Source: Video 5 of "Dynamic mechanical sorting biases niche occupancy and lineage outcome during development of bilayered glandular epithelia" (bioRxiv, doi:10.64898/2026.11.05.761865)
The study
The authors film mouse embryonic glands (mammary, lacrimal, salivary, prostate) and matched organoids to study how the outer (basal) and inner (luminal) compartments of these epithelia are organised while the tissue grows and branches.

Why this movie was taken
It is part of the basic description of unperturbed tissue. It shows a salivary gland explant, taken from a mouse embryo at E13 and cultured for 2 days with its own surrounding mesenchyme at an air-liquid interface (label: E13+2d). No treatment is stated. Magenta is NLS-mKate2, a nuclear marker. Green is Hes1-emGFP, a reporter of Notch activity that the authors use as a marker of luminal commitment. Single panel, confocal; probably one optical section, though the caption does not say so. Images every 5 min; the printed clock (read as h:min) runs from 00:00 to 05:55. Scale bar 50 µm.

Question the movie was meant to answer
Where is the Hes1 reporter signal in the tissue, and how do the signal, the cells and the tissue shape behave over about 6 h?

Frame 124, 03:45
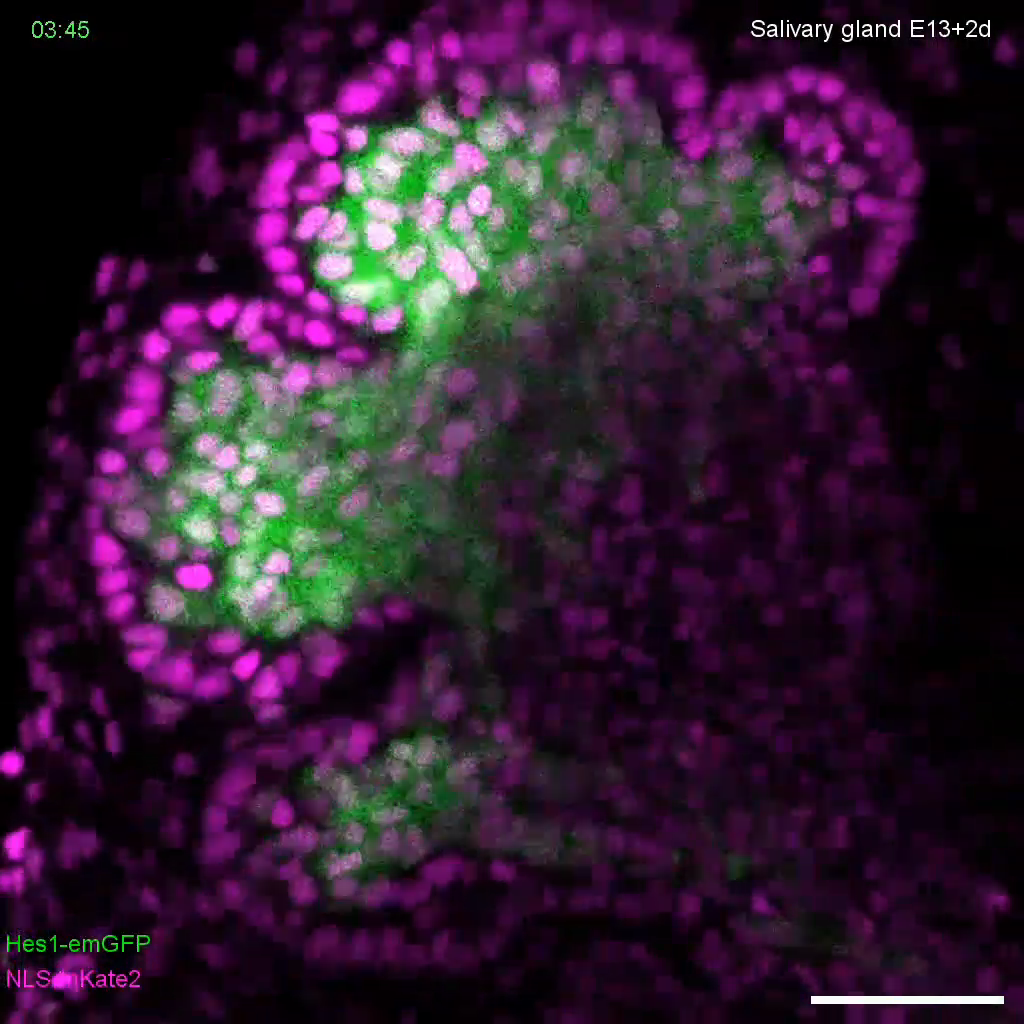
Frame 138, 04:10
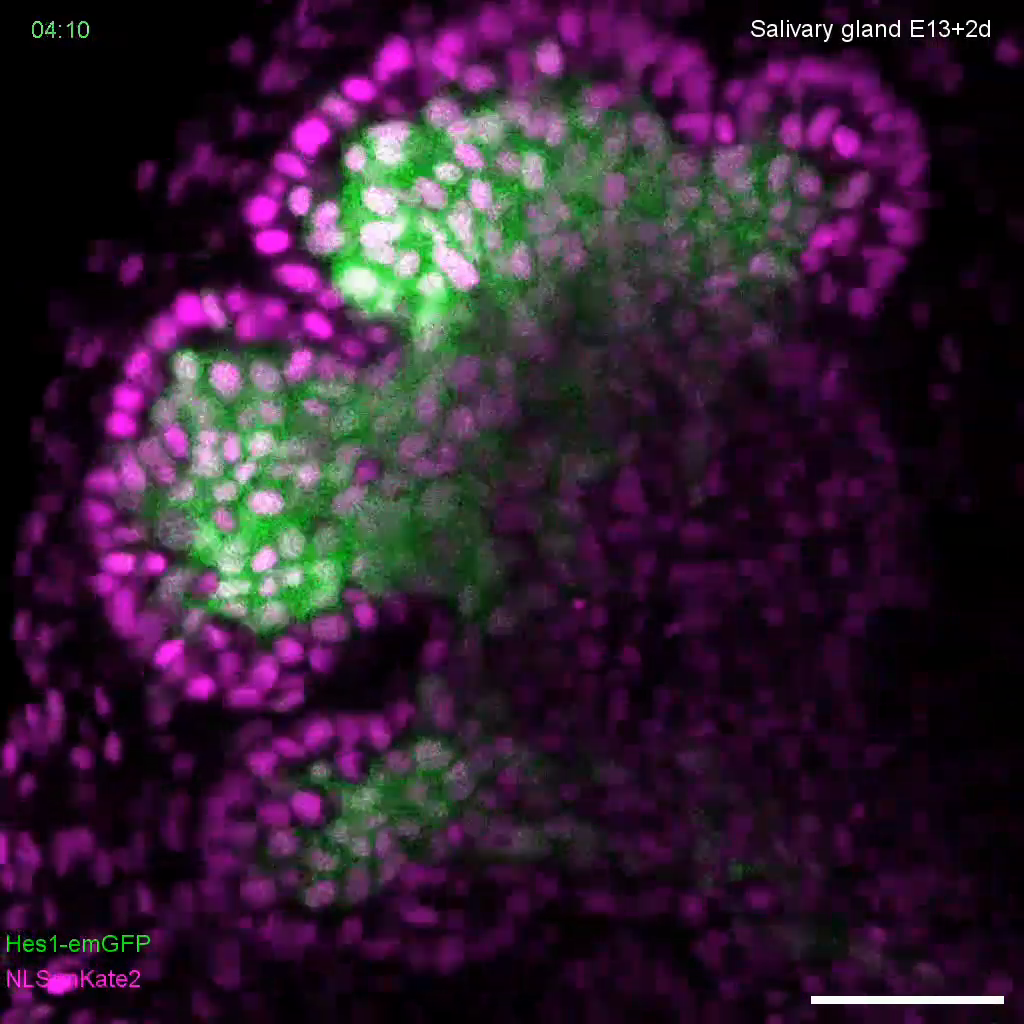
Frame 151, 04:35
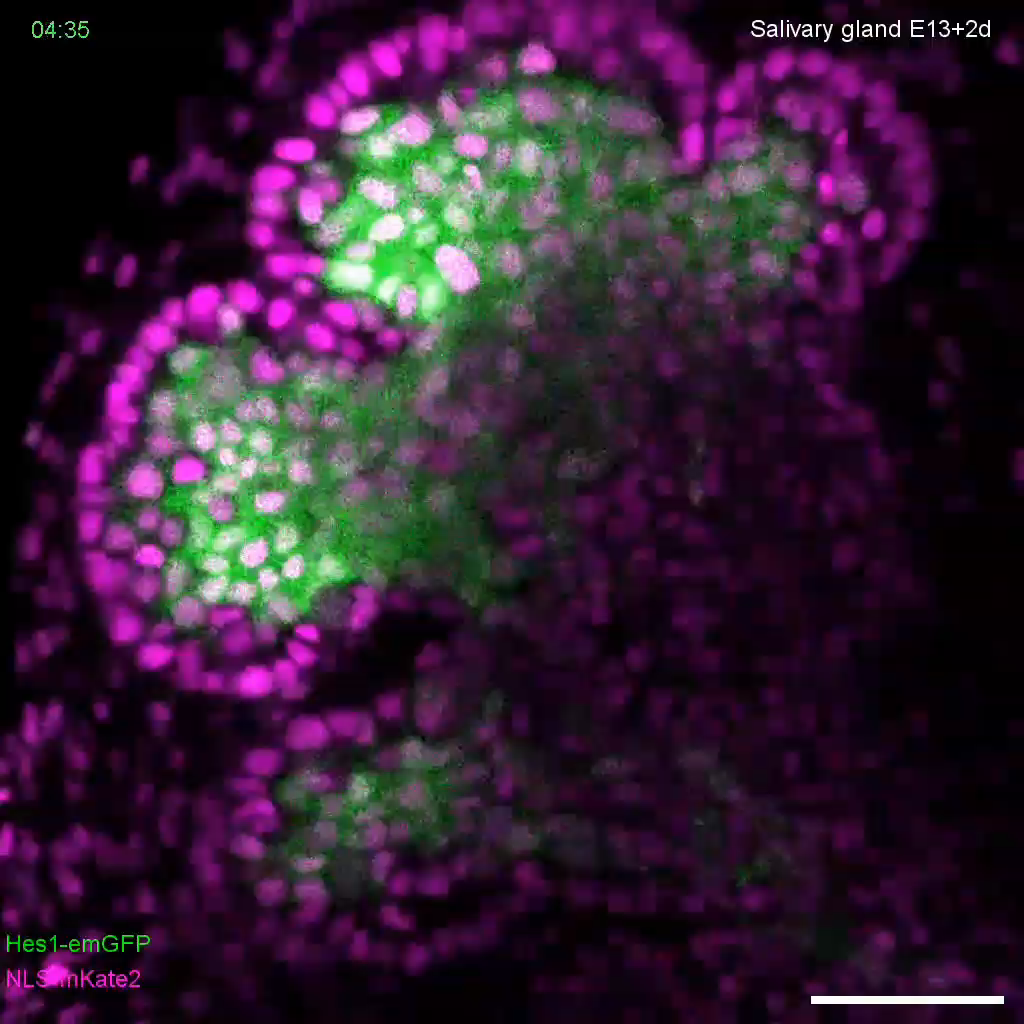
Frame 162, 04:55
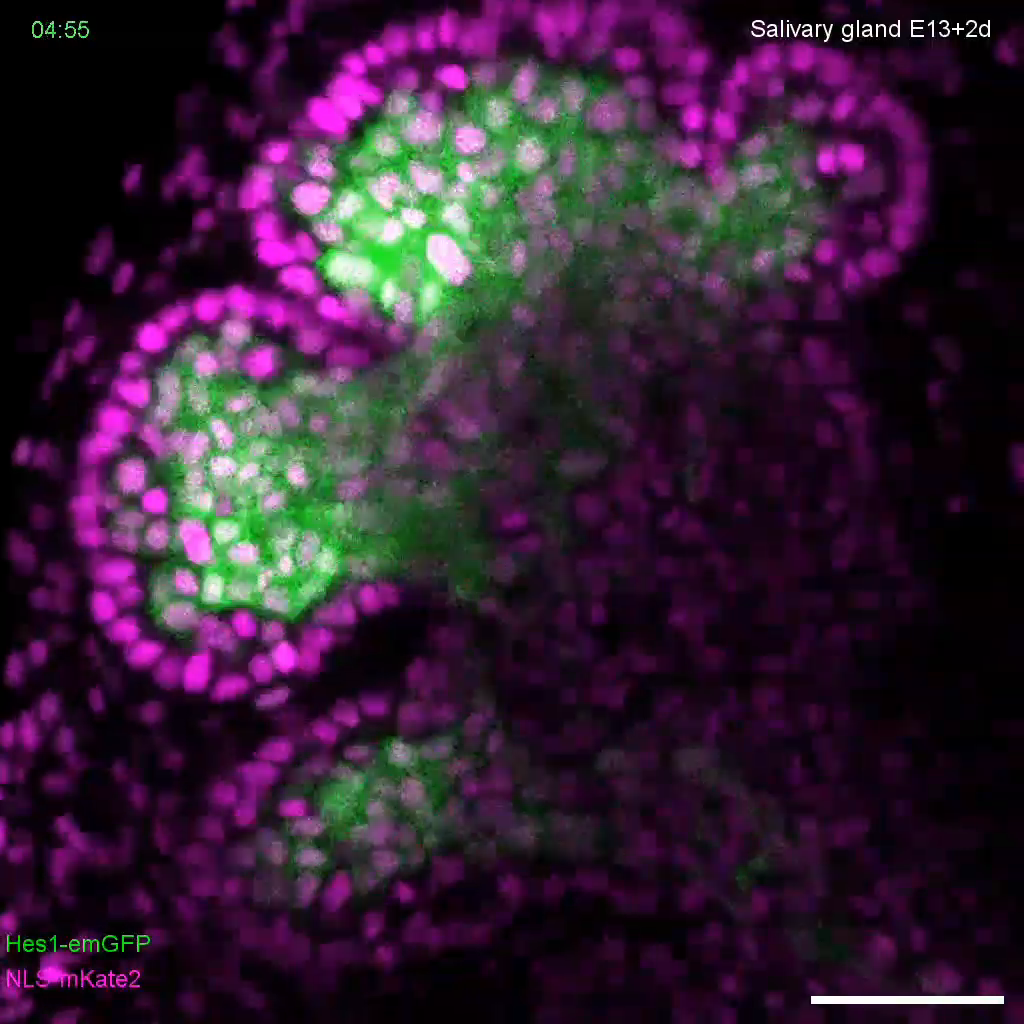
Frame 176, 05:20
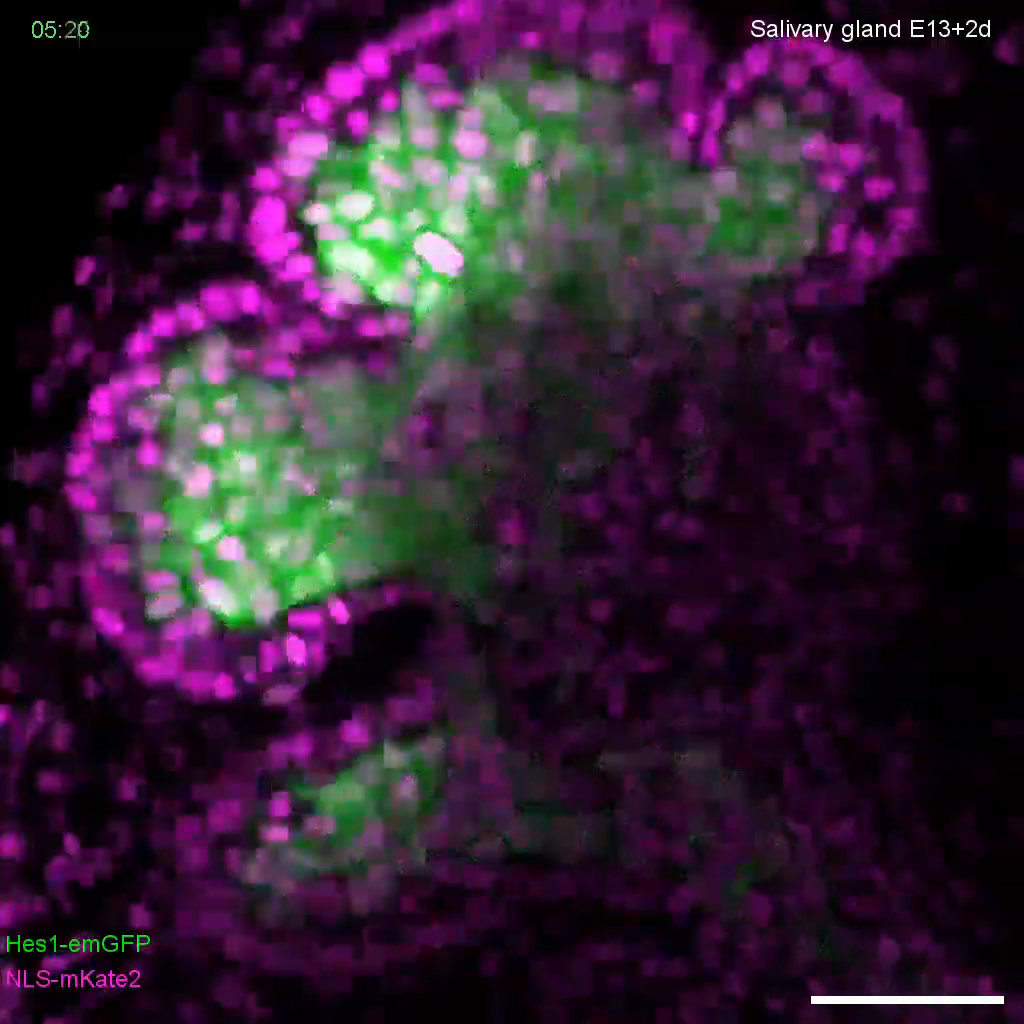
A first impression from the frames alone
A cell in the basal row gains Hes1 reporter before it moves inward. A slender nucleus with basal nuclei on both sides carries faint reporter at about 03:45 and roughly half the inner-cell level at 04:10. It nears the inner level by 04:20-04:25, while still in the row. Only then does it slip beneath a closing row, and it lies inside the Hes1 domain by about 05:10. Reporter rises relative to mKate2. If this is one cell, Notch activation (or release from repression) precedes exit, so position is not the first trigger. Fluorophore maturation puts the signalling event earlier still, when the cell was presumably more basal. Alternative: an inner cell wedged between basal nuclei that enters the optical plane. This is one cell.

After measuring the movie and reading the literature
Apparent Notch gain probably joins two different cells
A cell that seemed to switch on a Notch reporter while sitting in the outer layer is most likely two nuclei read as one, and the paper itself marks the brighter one as an inner cell on a brief visit to the outer layer.

What cannot be tested here comes first: there is no z-stack, membrane label or basement-membrane marker, so where this cell came from and whether it touched the basement membrane are unknown. Everything below concerns one event in one explant.

The outer layer of this salivary bud is a row of Hes1-negative nuclei around a Hes1-positive core. The first reader saw one nucleus in that row gain reporter over about 40 minutes and then slip inward, and inferred that Notch activation comes before exit.

The second half is visible. From 4:05 a slender, reporter-positive nucleus stands between basal nuclei by the cleft, with a reporter-bright stalk to the core, and it sinks to the core's edge by about 5:00-5:10 while the row closes above it. Its corrected green/red ratio is about 0.4, when basal neighbours sit at zero.

The gain is the weak part. The faint nucleus seen from 3:25 to 4:00 is probably a different object. It is flat at 0.09-0.13. At 4:00 it is still present while a dim patch marks the second nucleus's site, about 7 um away; five minutes later the first site has lost its reporter and the second is bright. Linking them needs 28 px in one interval, against a 99th percentile of 18 px among 1,982 nuclear links, and reverses their order around a basal neighbour. Two cautions: the second nucleus was placed by hand at these two times, and the links favour short steps.

One measurement goes against a simple focus account. The second nucleus steps from 0.22 to 0.36 between 4:10 and 4:15 while its red stays high (241 to 233). Overlap with a red-only basal nucleus, or saturation of red, could produce this, but neither is shown. A brief true gain in that nucleus is therefore not excluded.

The paper had already chosen this cell. Fig. 1I and Video S7 arrow it as "In-Out-In", an inner cell making a short visit. In organoids the authors report stable Hes1 states and treat abrupt changes as tracking artefacts. Yet the inner nucleus apparently arrowed at t-25 min moves the other way in this section and loses reporter, so the inner origin is inferred.

That Notch precedes exit has been proposed in epidermis (PMC13120672), and forced Notch drives basal-to-luminal conversion in these glands (PMC12084385). This movie does not establish it. I put a true in-row gain at about 10% and intrusion by an already positive inner cell at about 70%. The authors' own z-stack, followed back from 4:05, would settle it.

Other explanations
1. Real reporter gain in the basal row, either in A-B as one cell or in B alone at 4:10-4:15. For: g/R 0.22 to 0.36 with red unchanged. Against: for one cell, two objects at 4:00, the jump and the neighbour order; for B alone, a rise in a single 5-min step followed by a near-plateau. About 10%.
2. B is a basal-row cell that became Hes1-positive out of plane and leaves for the first time. For: no inner origin seen. Against: the stalk to the core; the paper's stable Hes1 states, measured in organoids only. About 15%.
3. Section drift past a fixed inner cell, with no real excursion. For: the section content changes at 3:55-4:05. Against: a gradual descent over about an hour with the row closing above. About 5%; drift may also contribute to the main account.
4. Noise, bleed or bleaching: simultaneous basal neighbours stay at zero. Below 2%.

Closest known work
Nearest: source preprint (opened): same cell, called In-Out-In, without reporter gain.
PMC13120672 (opened): mouse epidermis; of 136 Notch-reporter-positive basal cells none was K10-positive; the authors suggest Notch is an early, perhaps initiating, step of delamination, and NICD increases it. Same idea as the first reader's; differs in tissue and in having no single-cell reporter time course in the passages read.
PMC12084385 (opened): forced N1ICD converts adult basal cells to luminal in mammary, salivary, lacrimal glands and prostate, over days and with proliferation.
PMC5945229 (abstract only): Notch stays active in prospective neurons until they delaminate.
Left as new: nothing established; only the untested possibility of a spontaneous gain in a salivary basal row.

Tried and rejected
Absolute green alone: replaced by display-corrected g/R. mKate2 ratio as a focus control: rejected, since a nearby inner nucleus changes ratio as its red rises. Partial-volume entry as the full explanation of the 4:10-4:15 step: withdrawn, since red did not rise. Automatic search for other reporter-positive wedges: it mixed in weak inner areas and deeper tissue and its output was cut off, so it gives no count. Aperture radius (4, 6, 8 px) does not change the ratios materially. Repeated frames were collapsed; frames after about 5:05 are heavily compressed and not relied on.

